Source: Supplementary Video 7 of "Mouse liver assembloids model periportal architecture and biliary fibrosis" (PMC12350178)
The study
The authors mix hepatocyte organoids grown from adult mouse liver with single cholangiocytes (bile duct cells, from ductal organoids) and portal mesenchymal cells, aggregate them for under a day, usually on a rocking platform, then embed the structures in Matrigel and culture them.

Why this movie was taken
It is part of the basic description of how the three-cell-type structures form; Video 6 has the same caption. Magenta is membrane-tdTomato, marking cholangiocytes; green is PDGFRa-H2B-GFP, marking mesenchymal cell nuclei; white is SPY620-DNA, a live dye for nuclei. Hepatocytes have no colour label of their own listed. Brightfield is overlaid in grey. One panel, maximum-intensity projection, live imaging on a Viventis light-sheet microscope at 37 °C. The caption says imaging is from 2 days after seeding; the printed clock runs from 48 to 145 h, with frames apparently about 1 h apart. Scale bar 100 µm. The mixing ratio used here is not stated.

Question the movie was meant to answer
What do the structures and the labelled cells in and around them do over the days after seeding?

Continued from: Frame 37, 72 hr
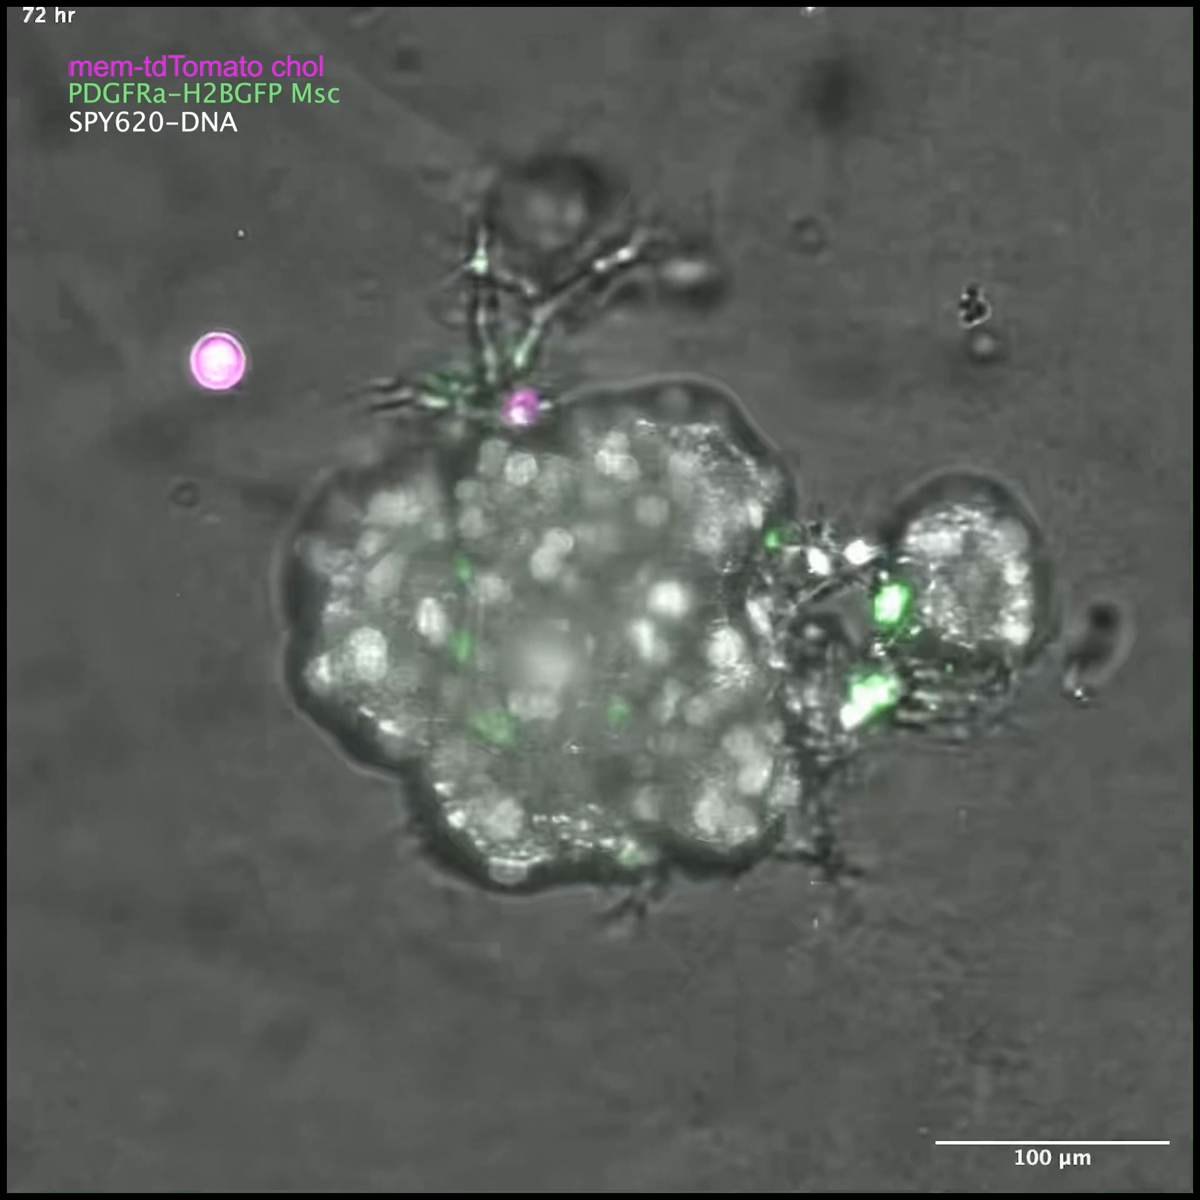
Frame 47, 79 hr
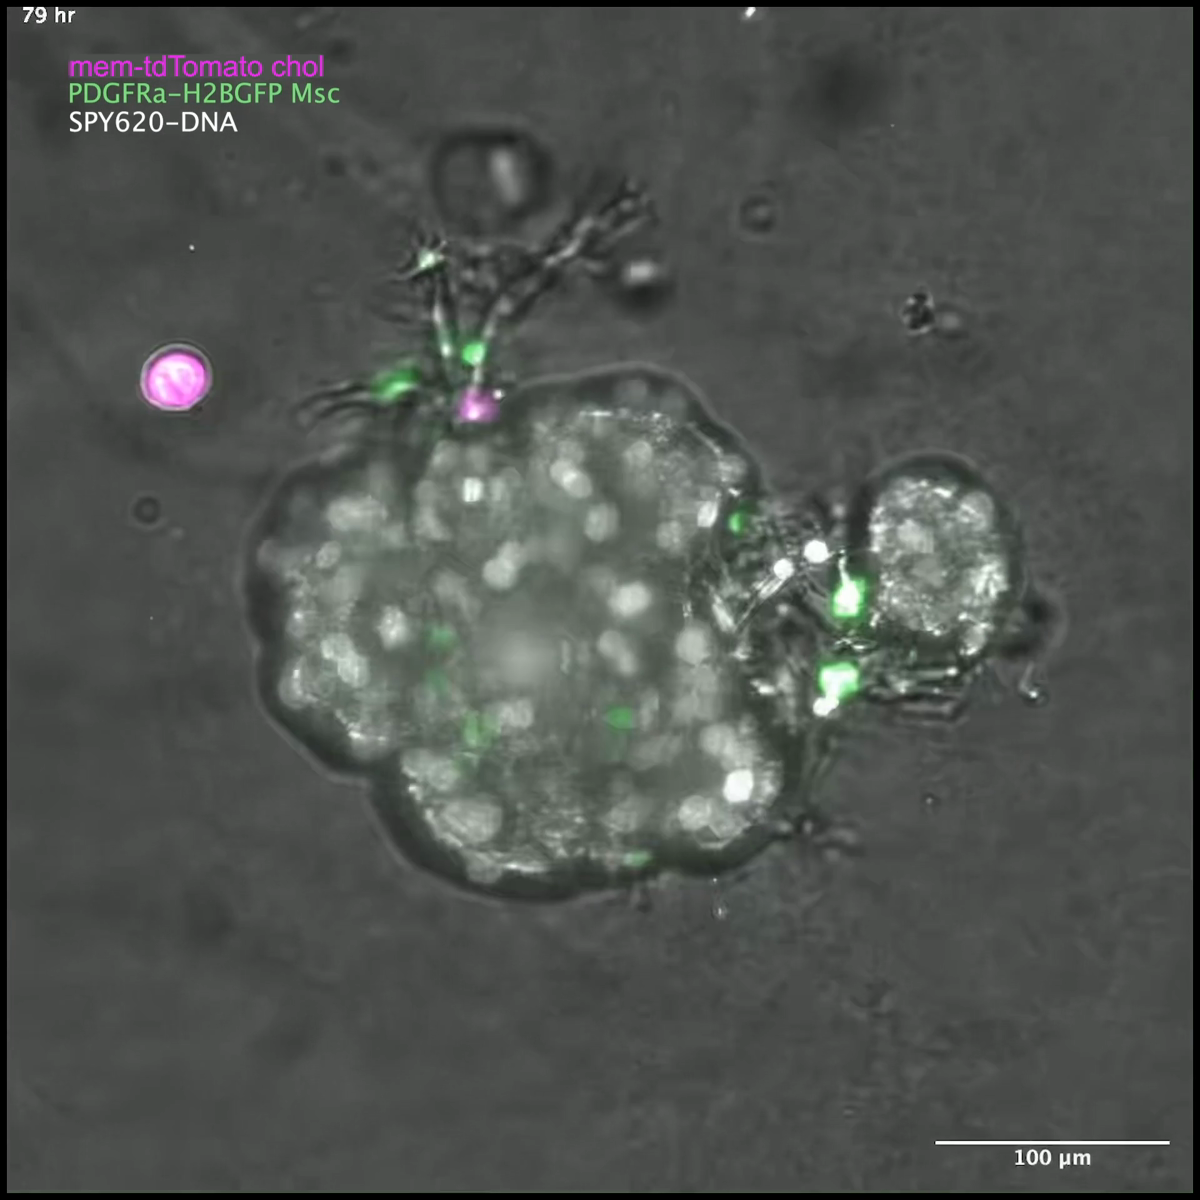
The lone cholangiocyte structure is no longer static: it is growing, perhaps by division, despite touching no other labelled cell. Its diameter rises from about 25 to 28 µm, mostly after 77 h, when it reaches 30 µm along its longer axis. Bright tdTomato lines now cross its interior, as new membranes between daughters would. If it was already a small cluster, these could be existing borders coming into view, and folding or refocusing could also give lines. In ductal organoid culture, single cholangiocytes can grow into cysts, so its roundness no longer implies quiescence.

The large body may be proliferating too. Near its upper margin, two short parallel DNA bars a few micrometres apart appear at 79 h, resembling anaphase, probably in a hepatocyte. A nucleus in the lower lobe turns bright and compact by 77 h and stays so; it could be mitotic or dying.

At the upper edge, one mesenchymal process extends by roughly 20 µm, mainly after 75 h, while the stub below nearly disappears. Two PDGFRa-H2B-GFP nuclei brighten at the process bases, perhaps by entering focus. The adjacent cholangiocyte stays compact and the gap stays open.

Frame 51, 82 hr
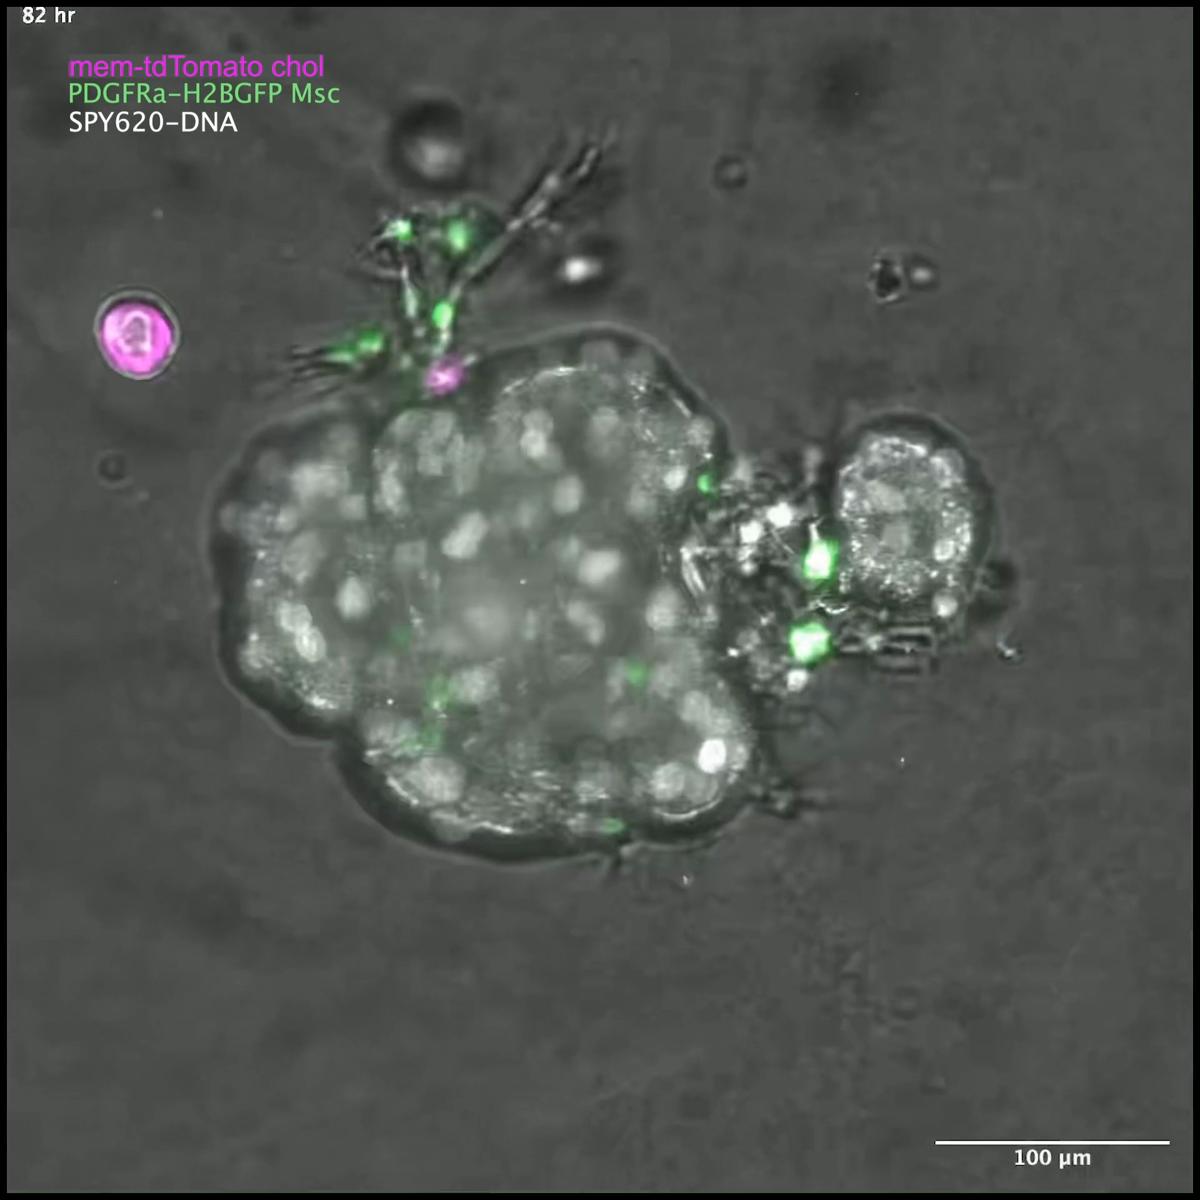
The lone cholangiocyte structure now looks to be becoming a small hollow cyst. It widens from about 28 to 32 µm, and by 82 h a tdTomato-bright rim surrounds a dim centre, following a smaller ring at 80 h. This fits apical membranes enclosing a lumen, which strengthens the case for several cells, although a vacuole could look similar and separate daughters are not resolved.

Within the large body's outline, one PDGFRa-H2B-GFP nucleus moves about 18 µm toward the gap side while nearby hepatocyte nuclei and other mesenchymal nuclei nearly hold position. That mesenchymal cell is probably crawling through or over the epithelium. Another reporter-positive nucleus appears among the outer processes, over 50 µm into the gel, probably entering focus.

The DNA bars close into one bright patch, then fade. Without visible daughter separation, the anaphase reading weakens, though decondensation remains possible. The compact nucleus in the lower lobe has now persisted at least 5 h, too long for an ordinary division. Mitotic arrest or death is possible, but its outline is smooth and unbroken, so a condensed nucleus that is doing neither cannot be excluded. The edge cholangiocyte remains compact.

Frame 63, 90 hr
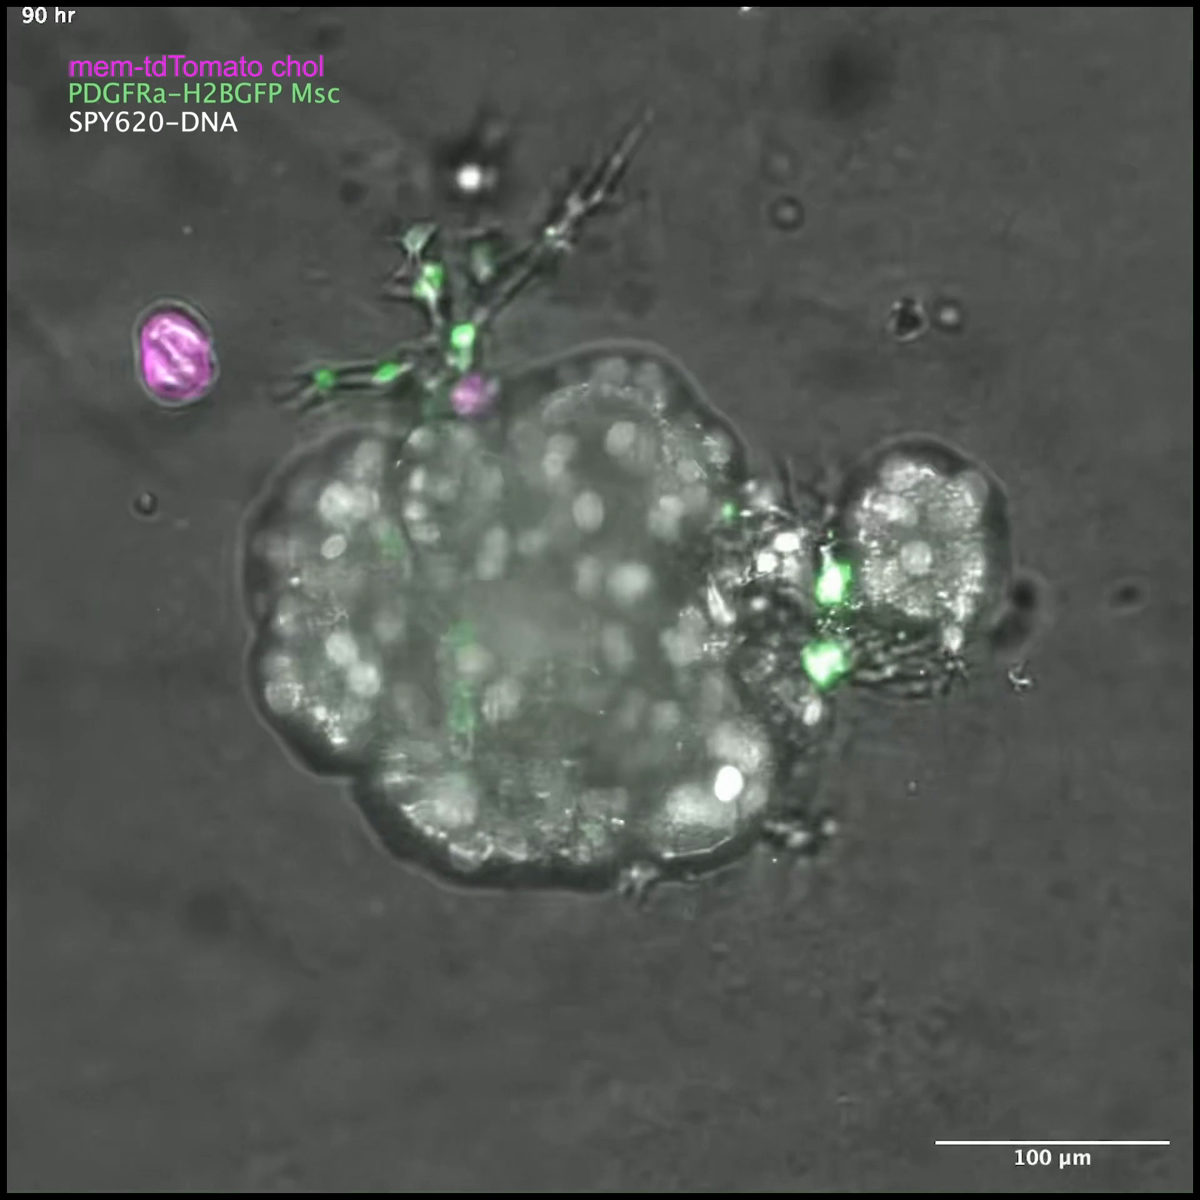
Mesenchymal cells are now clearly migratory. Inside the large body's outline, the PDGFRa-H2B-GFP nucleus that had crept toward the gap turns back, covering about 60 µm between 84 and 87 h. By 90 h it settles among the reporter-positive nuclei on the far side, roughly 90 µm from its turning point. Another nucleus leaves that group and moves some 35 µm away between 87 and 89 h. Hepatocyte nuclei along both routes hardly move, so the cells are probably crawling rather than being carried. The projection still cannot say whether they move between hepatocytes or over their surface.

At the upper edge, two processes each lengthen by roughly 15–20 µm into the gel. Reporter-positive nuclei are spaced along them, as if cell bodies were following their protrusions outward.

The lone cholangiocyte structure keeps an inner tdTomato ring until 87 h, stretches to about 43 by 32 µm at 88 h, and is rounder and about a quarter smaller in projected area at 89 h. By 90 h it is long again, with bright parallel lines across it. A small lumen filling and leaking would do this, but cell borders turning in the projection could too. The compact nucleus has persisted for 13 h without fragmenting, which fits arrest or a stably condensed nucleus as well as death. The edge cholangiocyte stays compact.

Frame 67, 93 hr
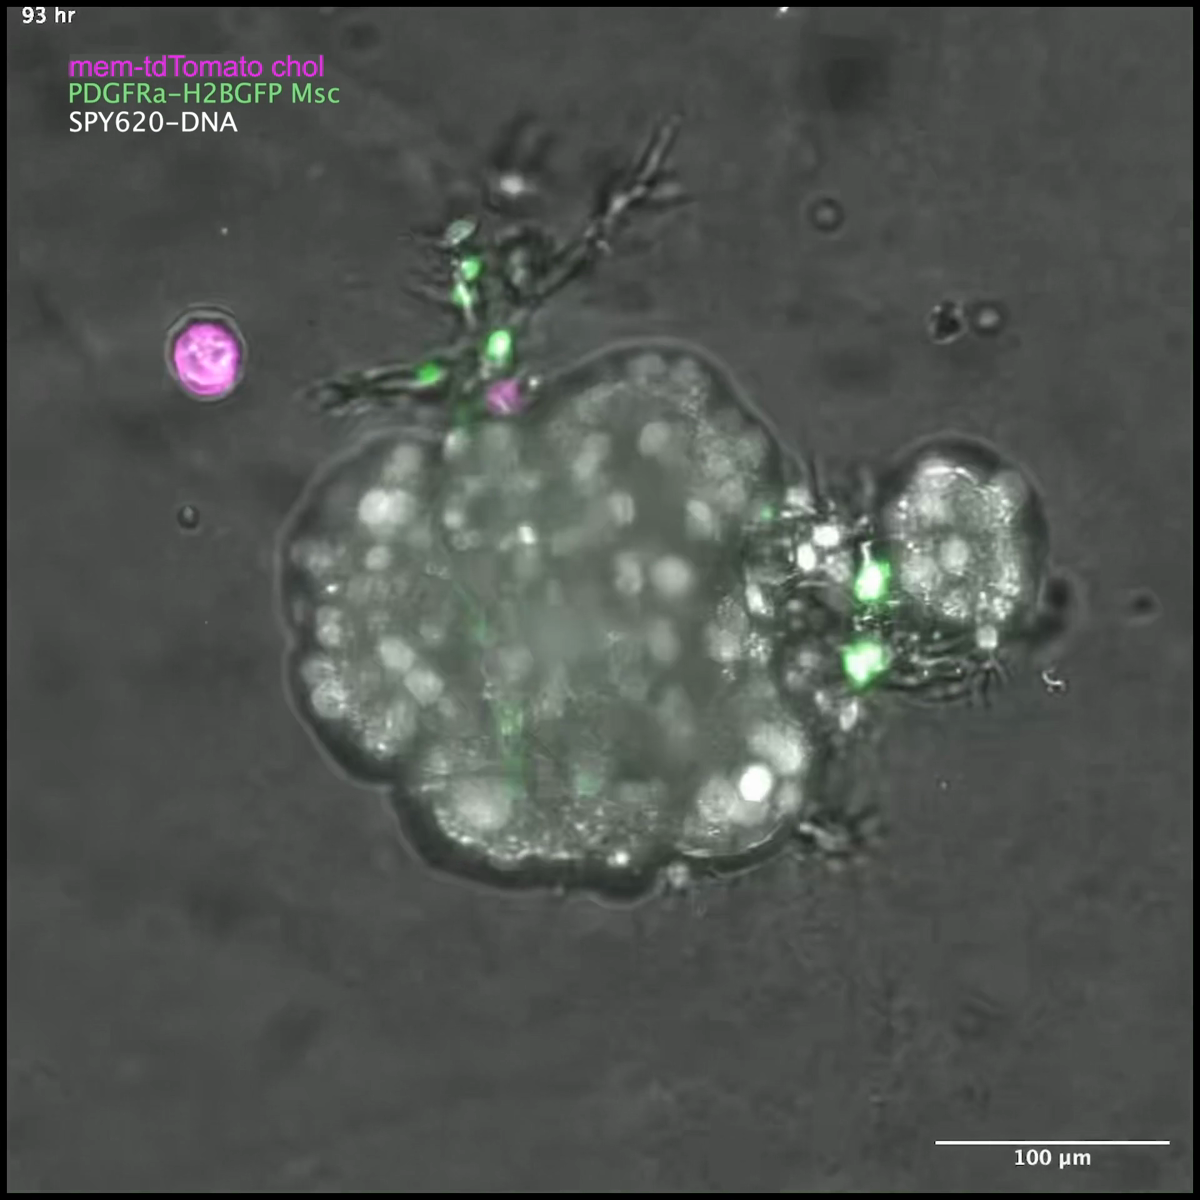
The lone cholangiocyte structure abruptly compacts. It is still elongated at 91 h, but by 92 h it is round, about 30 µm across, with brighter tdTomato packed into a mottled interior in place of the parallel lines. A small cyst losing luminal fluid would do this within an hour, as cultured duct cysts sometimes do, and so would contraction of a cell cluster. An elongated structure turning end-on would also look rounder and brighter, so the volume may not have fallen. The intact outline argues against fragmentation.

At the upper edge, the mesenchymal cells remodel more than they advance. The longest process gains a side branch near its tip with little net extension, and the outermost nucleus on the neighbouring process disappears by 92 h, probably out of depth. One elongated PDGFRa-H2B-GFP signal resolves into two spots about 12 µm apart. This could be a division or overlapping nuclei separating, since no mitotic figure is visible.

The edge cholangiocyte remains compact and the gap stays open.

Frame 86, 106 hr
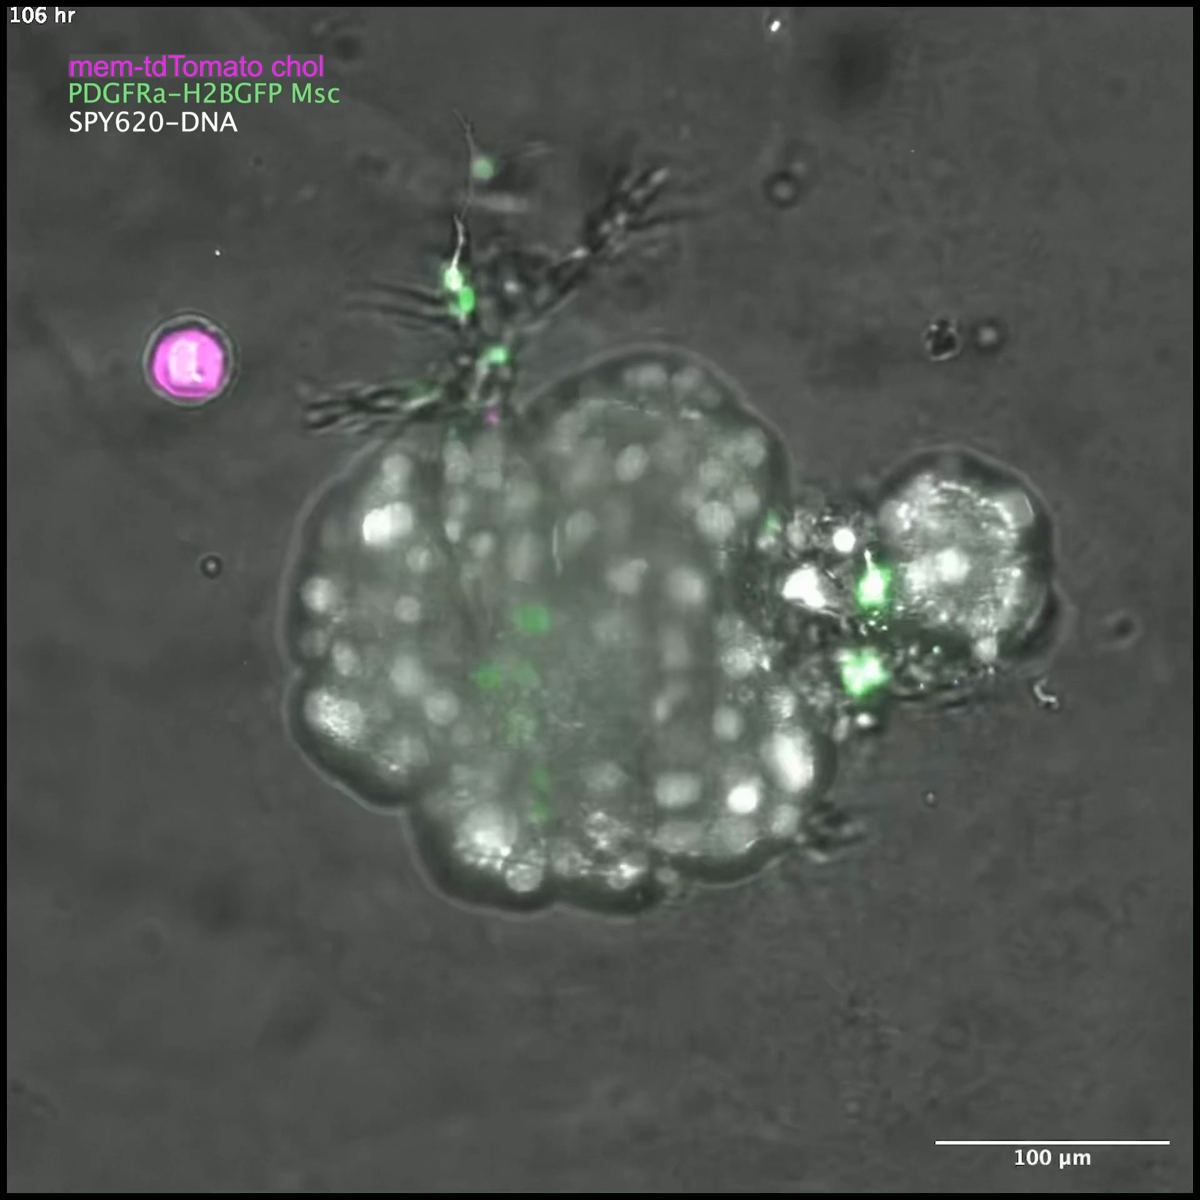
A hepatocyte in the large body's lower lobe probably divides, the clearest sign of proliferation so far. Beside the long-lived compact nucleus, one pale nucleus at 93 h gives way at 94 h to two bright, parallel DNA masses about 18 µm apart, which swell and pale by 95–96 h, as daughter nuclei decondensing after mitosis would.

The lone cholangiocyte structure keeps changing volume. It swells to about 37 by 35 µm at 97 h around an inner tdTomato ring, shrinks to about 30 µm by 102 h with a bright solid-looking interior, then starts to enlarge again. Filling and emptying of a small lumen fits this, though no open lumen is clear at 106 h.

The cholangiocyte at the upper edge is probably dying. It compacts from 94 h, shrinks further through 102 h and is only a tiny tdTomato remnant by 106 h. In duct organoid co-cultures, direct mesenchymal contact can stop duct cells dividing and make organoids collapse (PMC8577825), so contact could contribute here. Mesenchymal nuclei beside it dim at 104 h too, so depth exaggerates the loss.

One PDGFRa-H2B-GFP nucleus advances roughly 30 µm into the gel along a thin process, so a cell body is following its protrusion. The bodies stay apart.

